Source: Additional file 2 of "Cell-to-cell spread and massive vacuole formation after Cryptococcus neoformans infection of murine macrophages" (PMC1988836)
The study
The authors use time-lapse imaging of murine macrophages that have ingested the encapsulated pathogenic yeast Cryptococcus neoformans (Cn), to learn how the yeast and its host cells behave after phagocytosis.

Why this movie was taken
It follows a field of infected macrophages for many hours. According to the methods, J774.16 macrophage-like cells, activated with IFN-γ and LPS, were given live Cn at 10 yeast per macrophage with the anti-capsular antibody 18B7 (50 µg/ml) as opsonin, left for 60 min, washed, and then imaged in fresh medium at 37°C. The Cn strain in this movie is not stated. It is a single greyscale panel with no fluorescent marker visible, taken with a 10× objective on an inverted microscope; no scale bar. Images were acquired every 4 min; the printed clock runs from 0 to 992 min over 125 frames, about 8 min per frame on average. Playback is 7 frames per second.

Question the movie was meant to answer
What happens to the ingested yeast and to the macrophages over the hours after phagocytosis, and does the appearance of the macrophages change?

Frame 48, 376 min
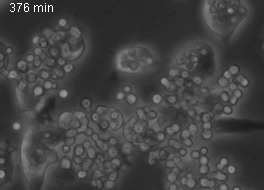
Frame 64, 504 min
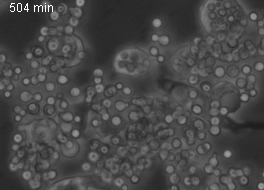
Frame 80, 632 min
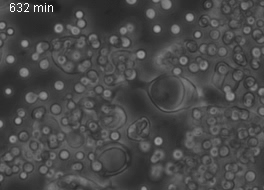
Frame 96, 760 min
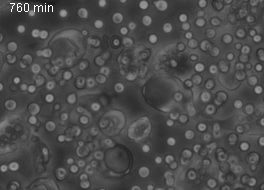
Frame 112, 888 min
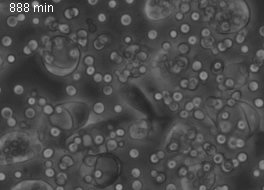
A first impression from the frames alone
Several infected macrophages develop one giant fluid compartment that fills most of the cell and can last for hours. Seen: a smooth, pale or dark round compartment presses the cytoplasm into a cap, crescent or thin rim. It appears first in the upper-left host (368-376 min), then the right-hand host (424-504 min), then others from about 544 min. None is present in the compact, yeast-filled hosts at the start. The compartments are far larger than a phagosome around one yeast, and several persist for hours without a visible burst. Inference: phagosomes or endosomes fuse and take in water, perhaps held by shed polysaccharide or caused by blocked lysosome re-formation. Ordinary activated macrophages are not expected to look like this, so it is the strongest change in host appearance.

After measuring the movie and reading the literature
Giant empty vacuoles after macrophages expel yeast
Several infected macrophages come to hold one huge, clear, fluid-looking bubble, in two clearly followed cells after they pushed out their yeast, which is what the source paper already reports using this same movie and one of the same cells in its figure.

Limits first: there is no membrane or fluid marker, no z-stack and no uninfected control movie, so what the cavity is made of and what causes it are untested.

Macrophages in this field start packed with yeast, push them out, and some are left with one enormous clear cavity. The cavity is real. Six host outlines show it, though the late ones may include earlier hosts seen again. A sharp inner outline sits within the cell's own outline, with a crescent of cytoplasm between. Fitted rims are 31-38 px across, against 7-7.5 px for a yeast, and clear views are nearly featureless. In the upper-left host the cavity held at most one yeast-like spot in 6 of 6 frames checked from 86 to 93, where random discs hold three or four. The lower-centre cavity lasts about seven hours. Drift, the illumination step and duplicated frames do not explain it.

Two corrections. Onset in the upper-left host is frame 39-40 (304-312 min), not 368 min, one or two frames after its yeasts spill out. And expulsion comes first wherever both steps were followed: upper-left and right-hand, 2 of 6 vacuolated hosts. Looking the other way, of six hosts followed through expulsion, two gained a clear giant vacuole, one probably did, and three showed none that could be resolved among crowded yeast. The upper-left cavity also disappears from view at frames 44-46 and 80-84, and the automatic detector missed the early vacuoles.

The best reading is that the emptied shared phagosome, or its fused remnants, remains and swells. An overlying bleb is unlikely given the double outline and the migration of the centre-right cell. Swelling unrelated to expulsion stays open: one infected cell with no expulsion seen holds several round compartments. The other movie ends too early to help.

The source paper reports this. 'Massive vacuole formation' is in its title, and Figure 3 shows this same upper-left cell with the nascent vacuole arrowed at 304 min; Figures 1 and 2 show other events. The text says uninfected and bead-fed cells lack it and proposes fusion of empty phagosomal remnants. Its legend says each extruding macrophage formed one, more than I could confirm. Phagosome emptying has later support.

Yeasts later seen inside the outline could mean refilling, but their number equals chance overlap. The finding is striking and genuine, but it is the paper's own result.

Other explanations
1. Endolysosomal swelling not caused by expulsion (PIKfyve-type failure, activation, long imaging); about 17%. For: expulsion untraced in 4 of 6 vacuolated hosts; the small oval infected cell, with no expulsion seen by frame 75, shows several dark rounded compartments; PIKfyve loss gives giant vacuoles (PMC11171791, abstract). Against: no single giant vacuole in that oval cell up to frame 75; the paper says uninfected and bead-fed cells did not show it, without counts. This movie holds no verified uninfected control.
2. External bleb or rounded dying cell over the host; about 8%. For: pale spheres at lower left. Against: double rim, crescent, migration, hours of persistence. No z-stack.
3. Vacuole still open to the medium after partial expulsion; about 4%. Not testable without a tracer.
4. Optical or focus artefact; about 1%. Against: checks.

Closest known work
PMC1988836 (opened, read whole): the same movie, cell and conclusion; lacks counts and durations. Nearest other paper opened: PMC2920849 (keyword passages): Cryptococcus leaves J774 macrophages by phagosome emptying, traced with dextran; same exit step, but the passages read describe no giant lasting vacuole. PMC1976318 (opened, keyword passages): companion on cell-to-cell spread, only mentions the source paper. PMC2670303 (opened, keyword passages): human monocytes, extrusion and spread, no giant vacuole in passages read. PMC9302974, PMC6021110, PMC11050866 (opened, keyword passages): no matching result found. PMC11171791 (abstract only, not opened): PIKfyve deficiency, giant vacuoles in zebrafish macrophages. What is left as new: only this movie's counts and about 7 h persistence.

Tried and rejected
Rim detector for onset: misses the early, crowded stage. Circle fits UL 88 and LC 92: wrong by eye. Refilling of the vacuole: blob counts at chance. Early pale spheres as vacuoles: outside hosts. Small oval cell as an ordinary-looking control: withdrawn after looking closely, it contains several round compartments. 'Every extruding host forms one': not borne out by my count. Size conflict with the paper: none, the Fig. 3 bar read by eye gives 14-15 um.

